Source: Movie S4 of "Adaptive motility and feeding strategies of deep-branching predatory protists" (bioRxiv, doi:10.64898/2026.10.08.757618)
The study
The authors film excavates, single-celled bacteria-eating protists with two flagella (anterior and posterior) and a ventral feeding groove, grown in batch culture with bacteria as prey. They compare species by high-speed imaging of single cells and by tracking of populations. This movie shows the freshwater species Reclinomonas americana.

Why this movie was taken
It is part of the basic description of single-cell behaviour, showing feeding, loricate cells (cells housed in a lorica) attached to a surface. No treatment is stated. Bright-field, no fluorescent markers; grey levels are optical contrast only. High-speed camera, recorded at 1000 fps, 63× water-immersion objective, possibly with an extra 1.6× (101× in total); samples about one week old. The file opens with a title card with a drawing, followed by a single-panel view. Clock in ms, top right; last frame 912 ms. Playback is slowed and some frames are repeated. Scale bar 10 µm. More than one cell is in view; the paper does not say which was tracked.

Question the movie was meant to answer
What do the cell body and flagella do, and on what time scale, while a cell is attached and feeding?

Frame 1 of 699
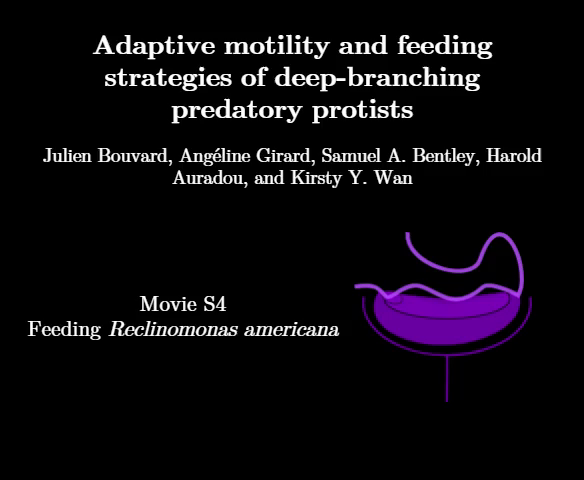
Reclinomonas americana feeds while anchored: the cell reclines in a stalked lorica with its ventral groove facing the water, so flagellar beating that would otherwise propel it can instead draw water and bacteria toward the groove. The title-card drawing gives the authors' plan of this system. Both flagella arise at one end of the cell; the posterior one undulates along the groove and projects past the far end, while the anterior one arches up and curls back over the cell. The small compartment at the far end of the groove is probably the site where prey is ingested.

In jakobids, the group to which this species belongs, the posterior flagellum is known to carry a vane and to drive the feeding current through the groove, where trapped bacteria are phagocytosed. The anterior flagellum's role in feeding is less clear; it may help steer water or prey toward the groove, or sense contact.

At 1000 fps, the recording can resolve individual flagellar bends and ask how each flagellum and the cell body move during attachment, and whether either changes when prey arrives. No living cell is visible yet, so beating, flow and feeding state remain unknown; the drawing is a model to test.

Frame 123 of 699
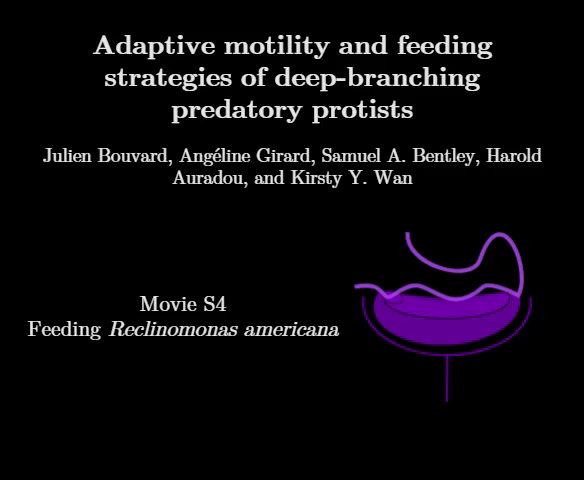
No living *Reclinomonas* cell has appeared yet. The authors' drawing is still on the card with both flagella in the same pose, and its slight dimming is only the card fading out. These 122 frames therefore add no biological time and say nothing about beating, feeding current or prey capture. The feeding posture described earlier remains the authors' plan and not something this movie has shown.

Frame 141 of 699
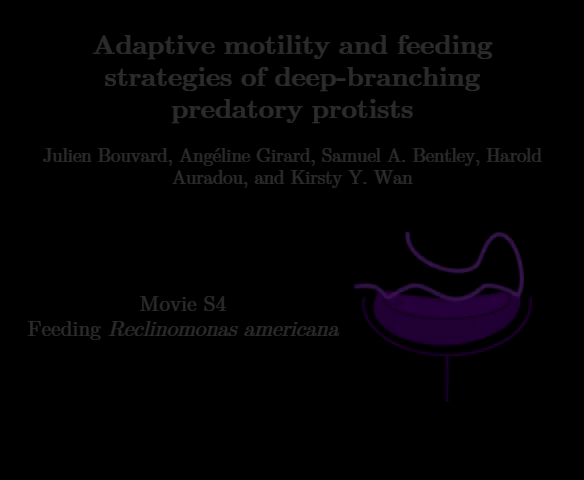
*Reclinomonas* itself has still not come into view: the drawn cell, lorica and both flagella keep exactly the same pose while the title card fades almost to black. The flagella have therefore shown no beat, and no prey has been seen, so this interval adds nothing about how the attached cell feeds or how fast its flagella move.

The drawing does leave predictions for the live recording. If the posterior flagellum drives the feeding current, its bends should travel repeatedly along the groove, and nearby bacteria should drift toward the cell while the lorica stays in place. If the anterior flagellum instead mainly senses or steers, it would probably move less regularly, or change its posture when a particle touches it. Neither has been tested yet.

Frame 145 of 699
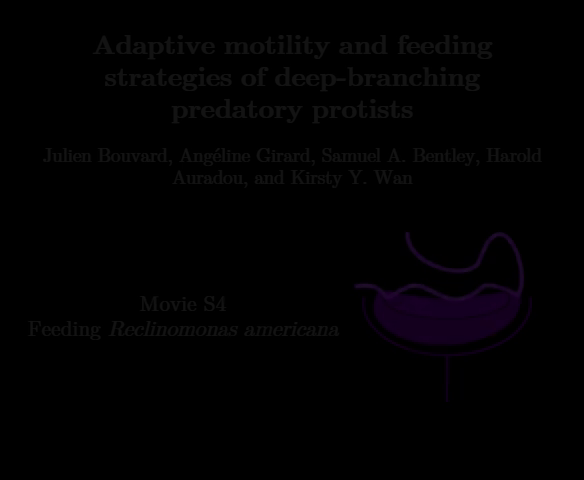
The living *Reclinomonas* cell is still not in view, so its biology has not advanced. The drawn cell, lorica, stalk and both flagella hold exactly the same pose while the last of the title card fades out. A static drawing cannot show beating, feeding current or prey capture, so the predictions for the two flagella remain untested, and the time scale of feeding is still unknown until the recording of attached cells begins.

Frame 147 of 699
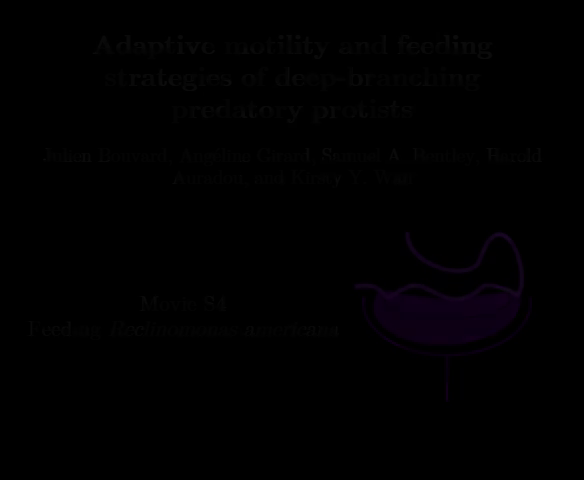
*Reclinomonas* has still not appeared alive, so nothing about its feeding has changed or been tested. The drawn cell keeps both flagella, lorica and stalk in the same pose as the card fades almost completely. The faint outline of the groove is now lost inside the cell body, but that comes from the fade and video compression, not from a groove closing or prey being taken in. Flagellar beating, feeding current and any response to bacteria remain unobserved, and no biological time has passed.

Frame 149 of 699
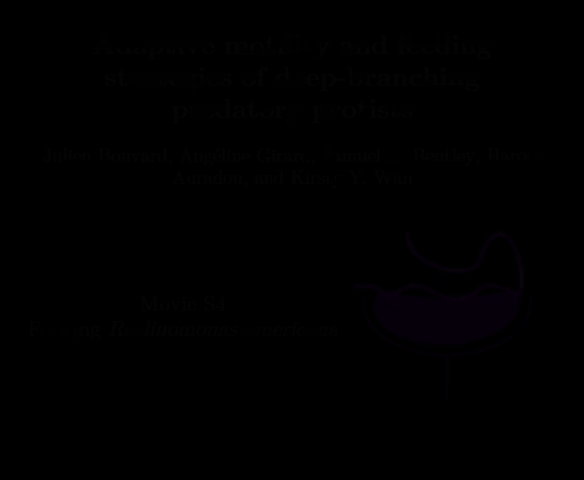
*Reclinomonas* is still represented only by the authors' drawing, so the living system has not advanced: both drawn flagella, the cell body, lorica and stalk keep exactly the same pose while the card reaches the last trace of its fade. The patchy shading inside the drawn cell comes from video compression and does not mark vacuoles or ingested bacteria.

No beat, feeding current or contact with prey has been recorded, and these frames carry no biological time. Whether the posterior flagellum sends bends along the groove, and whether the anterior one beats with it or moves independently, can only be judged once the attached cells appear.

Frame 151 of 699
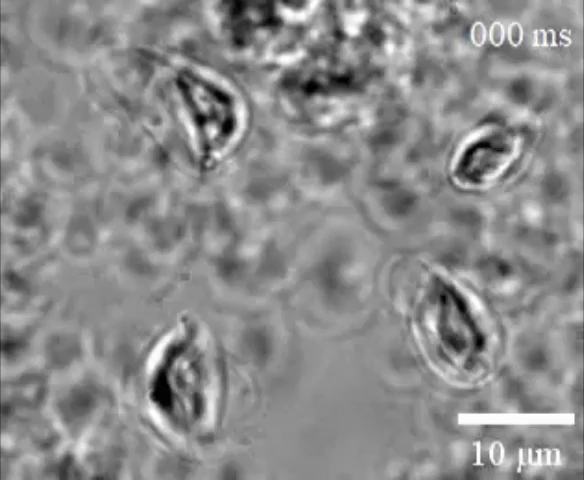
Living *Reclinomonas* now appear at 0 ms: at least four compact cells, spread over the surface among what are probably bacteria and debris. Each body is roughly 6–10 µm long. The cell nearest the scale bar sits inside a thin, separate outline with a clear gap around it, which fits a cell housed in its lorica. The upper-left cell has one strongly curved side and one flatter side, matching the drawing's reclining body with its groove along the flatter face, though the groove itself is not resolved.

Faint lines leave the upper-left cell on its flatter side, and a faint loop extends from one end of the cell near the scale bar. These are probably flagella, but anterior and posterior cannot yet be told apart. The smaller upper-right cell may be tilted toward the viewer.

One instant cannot show beating, current or ingestion. It sets the starting posture; firm attachment would predict flagellar movement around bodies that hold their places.

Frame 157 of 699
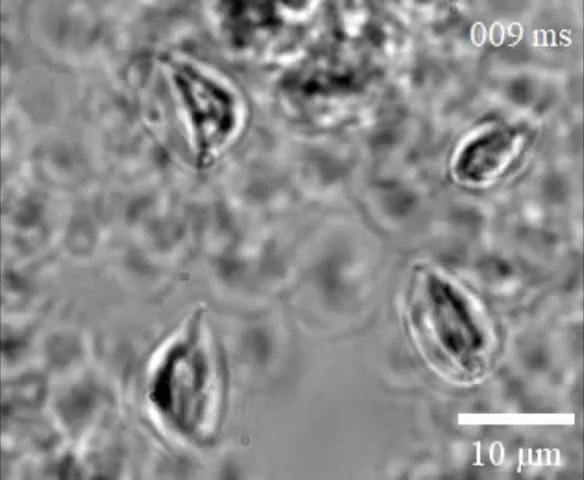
The attached cells are beating their flagella while their bodies keep their places: in 9 ms no cell travels, as firm anchorage predicts, but the bodies are not rigidly still. The lower-left cell's upper body tips by about 0.25 µm and the upper-left cell by up to 0.4 µm, probably recoil from the flagellar stroke. In the lower-left cell, the projection at the pointed end straightens from a short hook and swings about 2 µm to a new angle, too fast for slow reshaping of the cell body, so it is probably the base of a flagellum. Bright and dark bands inside this cell also rearrange between successive time points, probably as bends of the posterior flagellum and its vane pass along the groove.

The cell near the scale bar loses its flagellar loop within 4 ms, while the upper-left cell's extended flagellum curls back at its upper end, resembling the drawn anterior flagellum. One faint line on this cell's flatter side stays fixed, so it may be lorica wall and not flagellum, as I had suggested.

No full beat cycle, particle inflow or ingestion is visible yet.

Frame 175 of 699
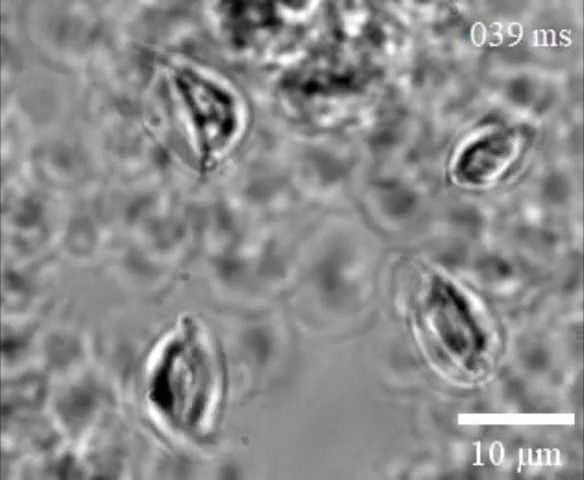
The attached cells now show a full, repeating flagellar cycle of about 20 ms, roughly 50 beats per second. In the lower-left cell, the flagellum at the pointed end stands extended at 9 ms, is bent into a short hook by 17–19 ms, extends again at 29 ms and re-forms the hook at 37–39 ms. The upper-left cell's flagellum also curls and extends over about 20 ms, and the faint loop beside the cell near the scale bar returns, so its earlier loss was one phase of a beat. This is probably the anterior flagellum, driven by dynein bending its axoneme.

The bands inside the lower-left cell do not return to the same arrangement after 20 ms but do after about 25 ms (12 and 37 ms, for example), so the posterior flagellum in the groove beats more slowly, near 40 per second. A small curved object beside this cell reappears at the same anterior phase, so it is probably flagellum passing through focus, not prey. The anchored bodies rock by 0.2–0.4 µm with each anterior beat. No ingestion is visible.

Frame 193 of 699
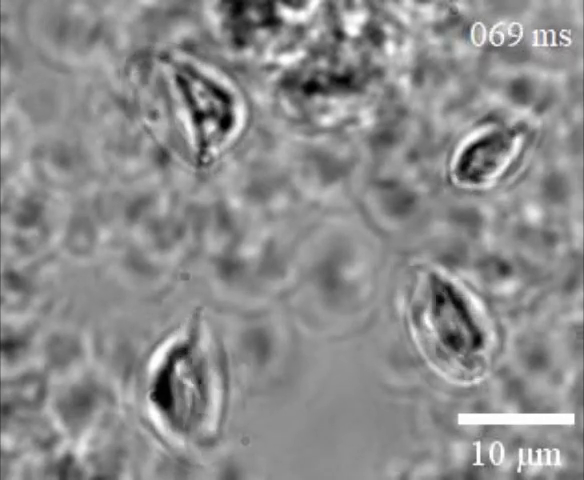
The anterior flagella keep their roughly 20 ms rhythm while the bodies stay anchored. In the lower-left cell, the flagellum extends at 49 ms, is hooked at 57–59 ms and extends again by 69 ms. The curved object beside this cell returns with the hook, supporting its reading as the far part of the flagellum curling back over the cell. The upper-left cell and the one near the scale bar repeat their beats at about the same period; similar rates alone could explain this, without coupling between cells.

Inside the lower-left cell, a dark band near the flagellar end at 44 ms lies about 3 µm farther down the groove at 49 ms, and a similar movement follows between 59 and 64 ms. These are probably posterior-flagellum bends travelling base to tip. The whole groove pattern again recurs best after 24–25 ms, so the later band is probably the opposite bend of the wave, a little over half a cycle on. This strengthens the case for a separate, slower posterior beat and would suit a feeding pump, but no prey inflow or ingestion is visible.

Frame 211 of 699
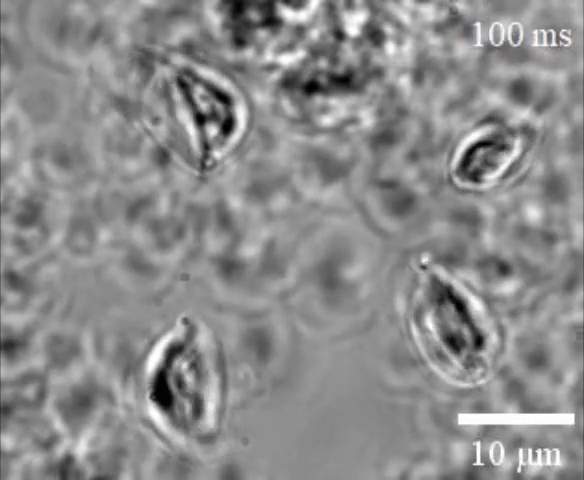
The anchored cells keep beating steadily. In the lower-left cell the anterior flagellum hooks at 77–79 ms, extends by 89 ms and is hooked again at 96–100 ms, so the roughly 20 ms cycle has persisted through the first 100 ms. The curved object beside this cell accompanies the hooked phase of both beats, further support for its being the flagellum's far part.

In the groove, a dark band near the flagellar end at 84 ms lies about 3 µm farther down by 89 ms, probably another posterior-flagellum bend, travelling roughly 0.6 µm per ms. The groove pattern differs between matching anterior phases, such as 69 and 89 ms, but nearly repeats between 59 and 84 ms, supporting a posterior cycle of about 25 ms against 20 ms for the anterior flagellum.

A bright dot sits at the pointed end of the cell near the scale bar at 100 ms. It may be a flagellum bent toward the viewer or a touching bacterium; return with the beat would favour flagellum. No prey inflow or ingestion is visible.

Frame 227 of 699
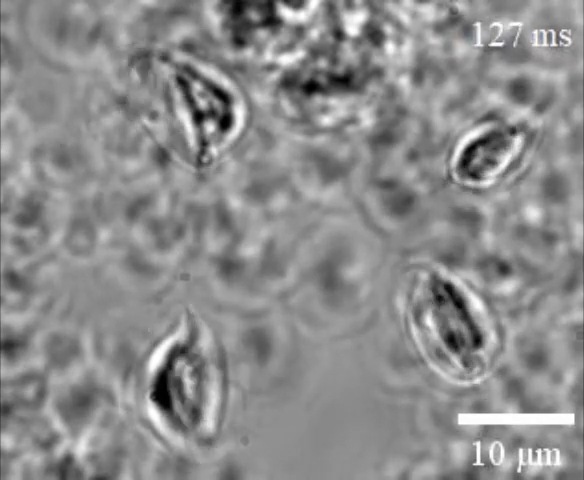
The anterior flagellum of the lower-left cell completes another cycle, and its order of movement is now clearer. It stands extended at 109 ms, has folded toward the groove side by 114 ms, stays hooked through 122 ms and is extending again at 127 ms. Its far part lies beside the tip at 114 ms and farther along the groove side by 116 ms, as a bend sweeping outward would produce. A quick fold followed by a longer hooked phase might push water toward the groove, but no flow is visible.

The posterior flagellum's dark band again moves about 3 µm down the groove between 116 and 122 ms. The groove pattern at 114 ms resembles that at 89 ms, 25 ms earlier, so two bands visible together probably mark opposite bends of one wave, with about 12 ms between their passages and about 25 ms for a whole posterior cycle.

The bright dot on the cell near the scale bar is gone by 103 ms, returns at 119 ms, one anterior beat after 100 ms, and is gone again by 122 ms. Such a brief return in step with the beat fits a flagellum bent into focus better than a captured bacterium. No cell travels.

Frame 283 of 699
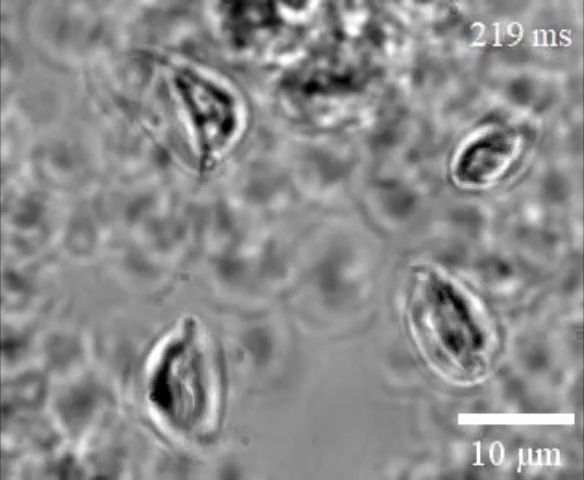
The attached cells keep beating steadily, with no sign of a pause or a changed stroke by 219 ms. In the lower-left cell, the extended anterior flagellum at 127 ms is matched closely at 189 ms; about three cycles of 20–21 ms account for this. The groove pattern does not match at those two moments, because 62 ms is about two and a half posterior cycles: the pattern still recurs best after 24–25 ms. The two flagella of this cell therefore keep separate rhythms, about 49 and 40 beats per second. The small upper-right cell also carries two rhythms, both faster, near 60 and 50 per second.

The upper-left cell's anterior flagellum is curled at 127 and 204 ms but reaches outward at 219 ms. The faint line on its flatter side also extends farther at 156, 174 and 219 ms, so my fixed lorica-wall reading probably holds only for its lower part; the moving upper part may be flagellum.

At 219 ms, a small object lies about 2 µm off the lower-left cell's groove side, probably the folded flagellum's far part. A passing bacterium remains possible, but no capture is visible.

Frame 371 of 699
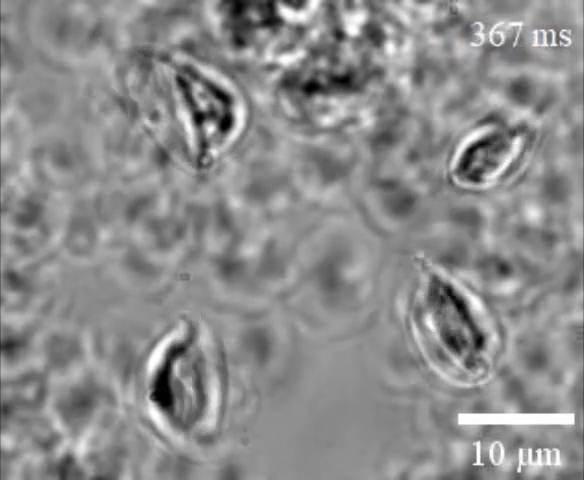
The anterior flagellum keeps its rhythm to 367 ms, with no sign that contact with prey has altered the stroke. In the lower-left cell its base holds a similar tight hook at 219 and 344 ms, a gap close to six cycles of about 20.3 ms, since the hook lasts several milliseconds. Viewed roughly every 25 ms, just over one beat, the flagellum steps slowly through its stroke: hooked at 219–244 ms, opening at 269, extended at 294, leaning toward the groove side at 316 and hooked again at 344.

The faint object off the groove side lies farther toward the cell's opposite end at 244 and 269 ms, and a similar outline returns at 344 and 367 ms. This makes the flagellum's far part more likely than a passing bacterium. The groove pattern is also partly alike at the matched hooks, as expected because 125 ms is about five posterior cycles of 24.7 ms as well as six anterior ones; the rhythms differ but come close to realigning over this gap.

A small dark spot beside the upper-left cell's flatter side does not travel; it rocks by 0.3–0.4 µm in step with the body. It is therefore probably stuck, perhaps to the lorica, rather than being drawn in. Ingestion is still not seen.

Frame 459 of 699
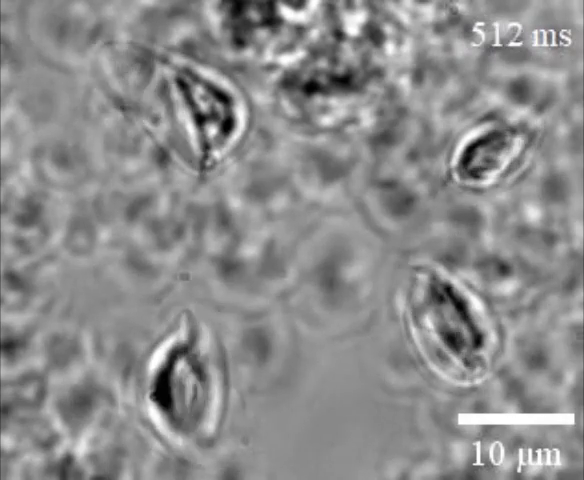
The anchored cells keep a near-constant beat to 512 ms, with no pause or shortened stroke to mark prey contact. The lower-left cell's anterior flagellum opens at 391 ms, extends at 415, is leaning or hooked at 439–489 and opens again at 512. Matching opening phases near 269, 391 and 512 ms, about 121 ms apart, fit six beats of 20.2 ms.

Each cell sets its own rhythm. The flagellum of the cell near the scale bar looks alike at 415 and 512 ms, which fits five beats of 19.4 ms, and following it through every beat gives the same rate, about 52 per second. The lower-left cell keeps about 49 per second, the upper-left about 50–51 and the upper-right 60. The cells are thus not locked to a shared beat, so coupling through the water is too weak to synchronise them.

The upper-left cell's flagellum curls tightly at its anterior end at 462 ms but arches widely from it at 512 ms, so much of its stroke sweeps water well outside the body. The small spot by its flatter side only rocks with the body, and no prey inflow or ingestion is seen.

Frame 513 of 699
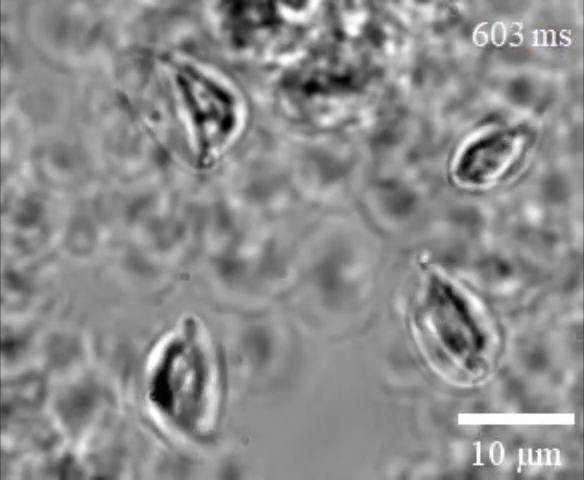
The anterior flagellum of the lower-left cell repeats its stroke very precisely. Three shapes recur about 61 ms apart: opening at 512 and 573 ms, a rounded hook at 529 and 589, and a tight, dark-tipped fold at 542 and 603. Three beats of 20.2 ms fit all three pairs, matching the earlier estimate. Such regularity suggests that this cell's dynein-driven beat continues without a detectable reset.

The posterior flagellum is not locked to that rhythm. Between 542 and 603 ms the anterior shapes match, but the dark band in the groove lies nearer the far end at 542. A gap of 61 ms is about two and a half posterior cycles of 24.7 ms, so the posterior wave should be near its opposite phase, as the mismatch shows.

At 603 ms the cell near the scale bar again shows a small dot just beyond its pointed end, as it did at 546 and 565 ms. Returns spaced by one or two of this cell's 19.3 ms beats identify it as bent flagellum, not prey. The bodies rock slightly but do not travel; no ingestion is visible.

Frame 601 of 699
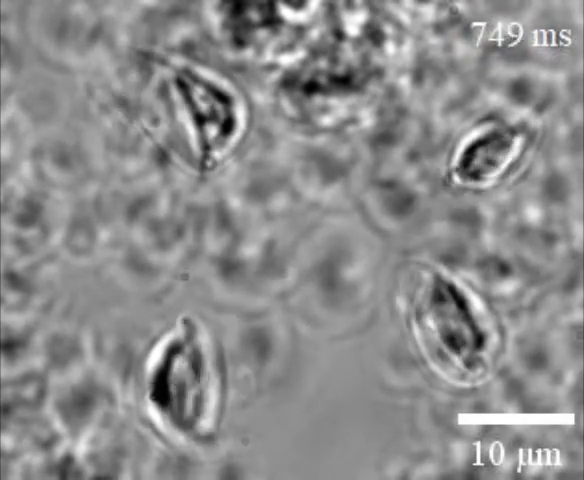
The anchored cells keep beating, and the lower-left cell's anterior flagellum now shows how its stroke reaches into the water. At 702 and 722 ms, it arches from the pointed end and extends 3–4 µm toward the groove side. The same arch after 20 ms is one beat, as is the rounded hook at 629 and 649. By 749 ms the base is hooked and a faint curve lies beside the groove, consistent with the far part having swept back alongside the cell. Such a sweep could push water toward the groove, though no flow is visible.

The posterior flagellum's band pattern differs across both one-beat pairs, as separate rhythms predict. It looks similar at 649 and 722 ms and, less closely, at 675 and 749, which fits three posterior cycles of about 24.7 ms. Bends of opposite sign pass a given point about every 12 ms, so each cycle sends two along the groove.

The dot on the cell near the scale bar is absent at 629 ms but flashes back at 623, 642, 679 and 699, in step with that cell's anterior beat. No ingestion is visible.

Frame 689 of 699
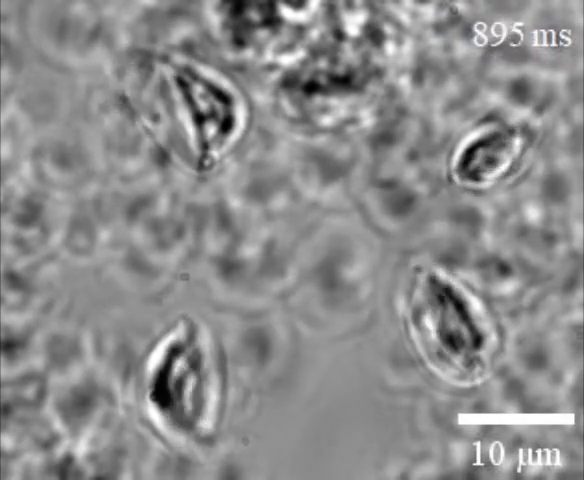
The anchored cells beat to 895 ms with nearly the rhythm they showed at the start. In the lower-left cell, the anterior flagellum has nearly the same upright shape at 775 and 795 ms and the same tight, dark-tipped fold at 849 and 869, one beat apart in each pair. It leans outward at 822 and is opening from the hook at 895. The upper-left cell's flagellum likewise curls at 775 and 795, and again at 849 and 869.

In the cell near the scale bar, the bright dot at the pointed end flashes at 775, 795, 815 and 833 ms and again at 872 and 892, each time one beat apart or nearly so, with the faint loop between flashes. This is strong evidence for a bent flagellum and against prey.

The groove pattern differs within each one-beat pair but is more alike about 74 ms apart (775 and 849, 795 and 869), as three posterior cycles of 24.7 ms predict; the posterior flagellum still beats more slowly than the anterior.

The bodies rock by 0.2–0.4 µm with each beat and the upper-left cell has shifted by less than 0.1 µm, so anchorage holds. Continuous pumping is probable, but neither inflow nor ingestion is visible.

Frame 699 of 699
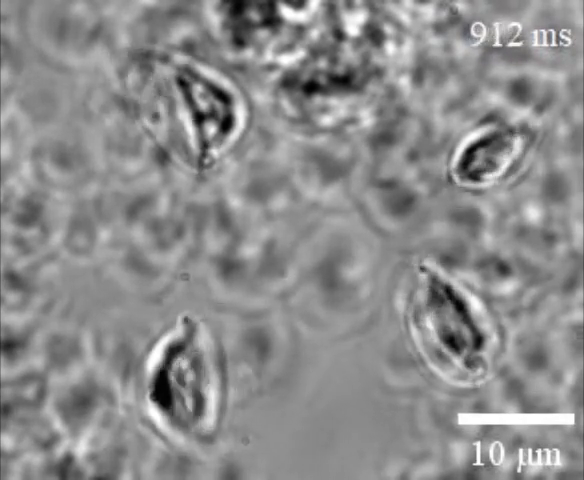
The lower-left cell's anterior flagellum runs through most of one last beat: opening from the hook at 895 ms, extended and tilted toward the groove side by 902, arched outward at 905, then folded by 909, with the dark-tipped fold at 912. It folds within 7 ms. In the cell near the scale bar, the dark flagellar spot at the tip gives way to a faint loop at 899–902 and returns by 909–912, as one flagellar beat would produce.

In the lower-left groove, a dark band travels about 4 µm away from the flagellar base between 895 and 902 ms, again near 0.6 µm per ms, and another is almost as far down by 912. The 10 ms between them is about half a posterior cycle, so they are probably opposite bends of one wave with a period of 24.7 ms.

Over 912 ms, no cell leaves its place, though each rocks by a fraction of a micrometre at its anterior rhythm while the flagella beat without a visible pause: in the lower-left cell about 49 anterior and 40 posterior beats per second. In all four cells the posterior flagellum is the slower one. Such beating could sustain a feeding current, but this movie shows neither prey inflow nor ingestion.

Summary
*Reclinomonas americana* is thought to feed by holding its body in an anchored lorica, so that flagellar beating moves water and bacteria toward the ventral groove. The title card shows this plan; living cells appear from 0 ms. Over 912 ms, none of four cells leaves its place, but each body rocks by about 0.2–0.4 µm with every anterior beat. A thin separate outline around the cell near the scale bar fits a lorica, and it rocks with the cell.

The probable anterior flagellum of the lower-left cell extends, leans toward the groove side, folds and hooks every 20.2 ms, about 49 beats per second, from start to end; at 702 and 722 ms it arches 3–4 µm outward. Dark bands, probably posterior-flagellum bends, travel along the groove away from the flagellar base at 0.5–0.6 µm per ms, with a full cycle of 24.7 ms, about 40 beats per second. In typical excavates, the group that includes jakobids, the vaned posterior flagellum drives a current through the groove, and bacteria are ingested at its posterior end [PMC13128348]. Here no inflow, prey contact or ingestion is visible.

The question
The movie answers the flagellar part well. Cells stay in place throughout, as comparing 69, 512 and 912 ms shows (frames 193, 459 and 699), apart from the rocking. The anterior rhythm shows in hooks and extensions alternating at 9–39 ms (frames 157–175) and shapes recurring at 512–603 ms (frames 459–513) and one beat apart at 775–795 and 849–869 ms (frames 601–689). Folding takes about 7 ms or less (902–909 ms, frames 689–699). Posterior bends cross about 7 µm of groove in 11–13 ms, and opposite bends follow each other about every 12 ms. Feeding is named in the movie's title, but prey capture and its time scale are not shown. In the authors' Movie S7 of another loricate cell, bacteria near the cell move at up to about 15 µm per second; at that speed a free bacterium in focus would cross more than a body length during this recording, and none does.

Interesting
The two flagella of each cell keep separate rhythms, the posterior always slower: 49 and 40 beats per second in the lower-left cell, 51 and 38 in the upper-left, 52 and 42.5 near the scale bar, 60 and 50 in the upper-right. In the lower-left cell, groove patterns differ when anterior shapes match, as at 542 and 603 ms. Steering and pumping could then be controlled independently. Confidence is high for the separate rates in these cells, low for their function; tracer beads around cells with one flagellum stopped would test it.

Neighbouring cells beat at different rates, so coupling through the water is too weak to synchronise them. Confidence is high. Longer recordings could show whether each rate changes with prey.

The rocking follows the anterior, not the posterior, flagellum. The stroke outside the groove probably pushes the cell and lorica on a flexible attachment, while the wave within the groove produces little net recoil. Confidence is moderate. A dark spot beside the upper-left cell rocks in step with the body, so it is probably stuck to the lorica; staining the lorica would test this.

